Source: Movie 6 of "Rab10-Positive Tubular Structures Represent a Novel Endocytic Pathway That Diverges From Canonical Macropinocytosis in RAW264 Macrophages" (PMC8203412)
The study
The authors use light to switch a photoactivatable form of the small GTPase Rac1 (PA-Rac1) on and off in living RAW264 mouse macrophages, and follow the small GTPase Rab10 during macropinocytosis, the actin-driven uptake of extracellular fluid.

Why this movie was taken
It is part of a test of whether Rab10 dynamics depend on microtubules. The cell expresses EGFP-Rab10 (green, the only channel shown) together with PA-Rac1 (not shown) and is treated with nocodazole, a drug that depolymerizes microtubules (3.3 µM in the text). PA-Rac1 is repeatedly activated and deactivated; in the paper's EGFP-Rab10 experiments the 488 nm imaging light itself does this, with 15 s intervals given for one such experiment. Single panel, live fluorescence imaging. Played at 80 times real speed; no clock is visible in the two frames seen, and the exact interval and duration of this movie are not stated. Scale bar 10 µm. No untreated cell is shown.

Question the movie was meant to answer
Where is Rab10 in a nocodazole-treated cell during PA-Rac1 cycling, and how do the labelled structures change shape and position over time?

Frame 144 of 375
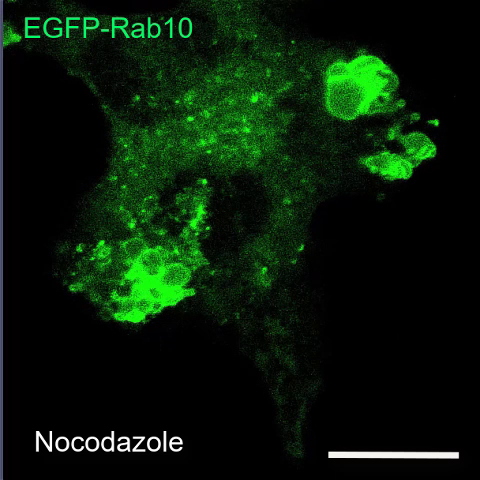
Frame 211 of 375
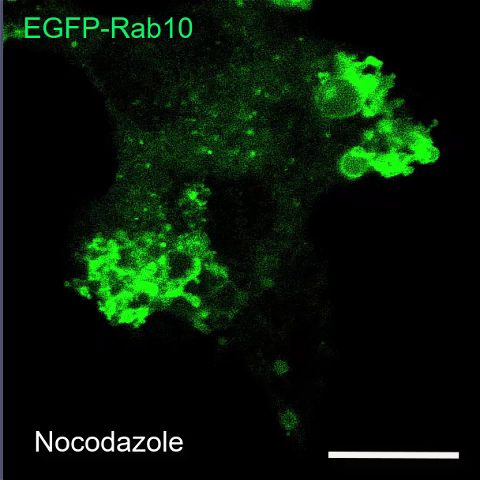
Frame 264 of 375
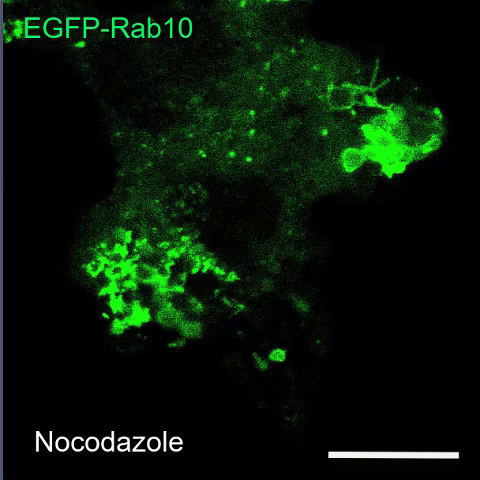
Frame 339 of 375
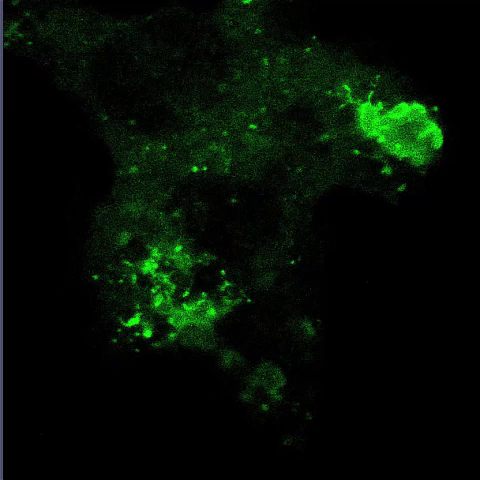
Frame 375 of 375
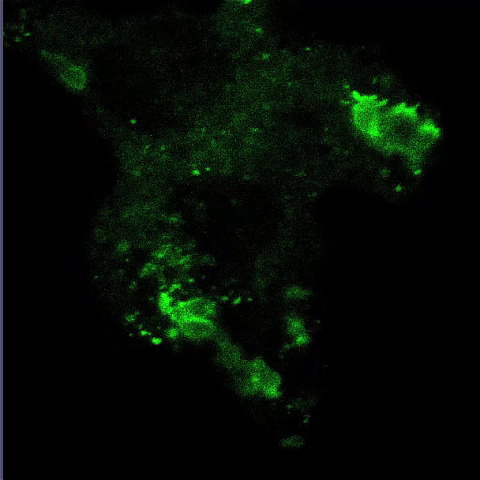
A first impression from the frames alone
A Rab10 wall breaks into beads while the dark space it bounds persists. At frames 225-246 a dark space about 2-3 µm wide is bounded on one side by a thick, continuous Rab10 septum. By frames 257-278 the wall is irregular and interrupted, and by frames 310-339 only puncta and short pieces surround a dark space in about the same place. If it is one compartment, Rab10 is lost from the wall by in-place segregation or vesiculation, not by collapse of the lumen. Rab10 in this system is normally linked to tubules. Beading could be what happens when Rab10 membrane separates from a compartment but has no microtubules to be drawn along. Alternatives are that the dark space is replaced by another one, or is a gap between folds.

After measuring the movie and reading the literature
Rab10 leaves a compartment wall in pieces
In one nocodazole-treated macrophage, a thick Rab10-bright wall beside one dark space broke up over five images while the space stayed in place; whether the space is a fluid-filled vesicle, and whether the drug matters, is untested.

The decisive tests cannot be run on this movie. It has no fluid, membrane, phase or Rab5 channel, and the paper shows no matched untreated network and no washout. What follows is one dark space in one nocodazole-treated cell.

The source paper proposes that macropinocytic cups rich in Rab10 turn into tubules that run along microtubules, while cups that keep little Rab10 become ordinary macropinosomes. The first reader noticed a thick Rab10 wall turning into beads while the dark space beside it remained.

That description holds. The dark space forms at about frame 216 from small pockets that join and was outlined in 37 of 37 images to frame 351. Because that tracker was hand-seeded, I also used a fixed disc: its mean stays at or below 0.27 of cytosol in 32 of 32 images, and it marks the only persistently dark patch inside the network. Over five image intervals (257-276) the west wall falls from 100% to 6% of angles brighter than three times cytosol. Bleaching does not explain this, since cytosol was not dimmer at 276.

Several measurements blur the picture. The rim was never a closed ring, the wall had weak points from the start, and brightness partly returned at 287, 306 and 344. Bright segments rose only from 1-3 to 3-6, and peak counting did not separate wall from beads. The space narrowed at 287-291. It was not darker than the adjacent lamella in 5 of 37 images.

The wall was a Y-shaped septum shared with neighbours. The upper neighbour filled in as the wall broke but was dark again by 302, and another lumen in this cell shrank leaving branched tubules. Collapse of neighbours may therefore account for part or all of the break.

Loss of Rab10 from a lasting lumen also occurs without the drug. In 1 of 5 other movies opened, Video 9, a large vacuole lost a patchy Rab10 rim and stayed (by eye), with a Rab5 ring. Supplementary Figure S1 plots Rab10 falling to baseline in about 40 s on a phase-bright macropinosome. The break here took about 50-60 s if images are 10-12 s apart. The text already reports short, non-vectorial budding in nocodazole, and Figure 4C shows only an earlier stage.

I read this as ordinary Rab10 departure from a lasting compartment, perhaps mixed with collapse of neighbours. A role for missing microtubules in keeping the remains local is untested. What is left as new is a single case of a known kind.

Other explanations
1. Neighbour collapse (about 35%, may act together with the best account): the septum belonged mainly to Rab10-rich neighbours, and the dark space is a separate Rab10-poor vesicle pressed against them. For: the wall is Y-shaped and shared; the far side of the space is faint and patchy; the upper neighbour's darkest spot rises from 0.24-0.51 of cytosol (242-261) to 0.75 at 276 as the wall breaks; in the upper-right cluster a lumen shrinks at 226-270 leaving branched thin tubules. Against: that upper spot is dark again (0.39) at 302-306, and the lower neighbour stays at 0.48-0.59 over 261-284, so neither is shown to close for good.
2. Gap between folds or thin lamella (about 15-20%). For: open south-east sector; not darker than lamella in 5 of 37 images. Against: rounded outline, stable position, darker in 32 of 37.
3. Replacement of one space by another (about 10%). For: narrowing at 287-291, overlap dips at 328, 344, 347. Against: disc mean never above 0.27 of cytosol in 32 of 32 images. Events between images are not excluded.
4. Bleaching, clipping or focus change alone (under 5%). Against: normalised to cytosol; clipping hides the fall; puncta stay sharp. A small focus change was not measured.

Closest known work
Nearest: PMC8203412 (source, opened). Same cells and probe; Rab10 leaves a lasting phase-bright lumen in S1A-B, and short tubules bud in nocodazole. Left as new: one followed case, in nocodazole, in which a wall breaks into pieces beside a dark space that stays.
PMC4214196 (opened, passages): EHD1, GRAF1 and MICAL-L1 in vesiculation of tubular recycling endosomes; tubules, not a macropinosome wall.
PMC8325962 (opened, passages): JIP4 and Phafin2 drive macropinosome tubules, and phosphorylated Rab10 recruits JIP4 to damaged lysosomes; no match for nocodazole.
PMC11760598 (opened, no match for nocodazole or macropinosome): Rab10 tubulation in infected cells.
PMC3091875 (abstract only, not opened): tubule fission leaves a residual endosome that matures.

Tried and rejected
A first threshold tracker leaked into the lamella and out of the cell; its numbers were discarded. A polar tracker replaced it, with a fixed disc as a check that needs no tracker. Rim peak counting failed to separate wall from beads, so beading rests on segment counts and on the images. Not run: the polar tracker on empty positions, a measured Rab10 trace in Video 9, single-lumen tracking in Videos 2, 7, 8 and 15. Searches for nocodazole-induced beading of Rab10 or macropinosome walls found no match.

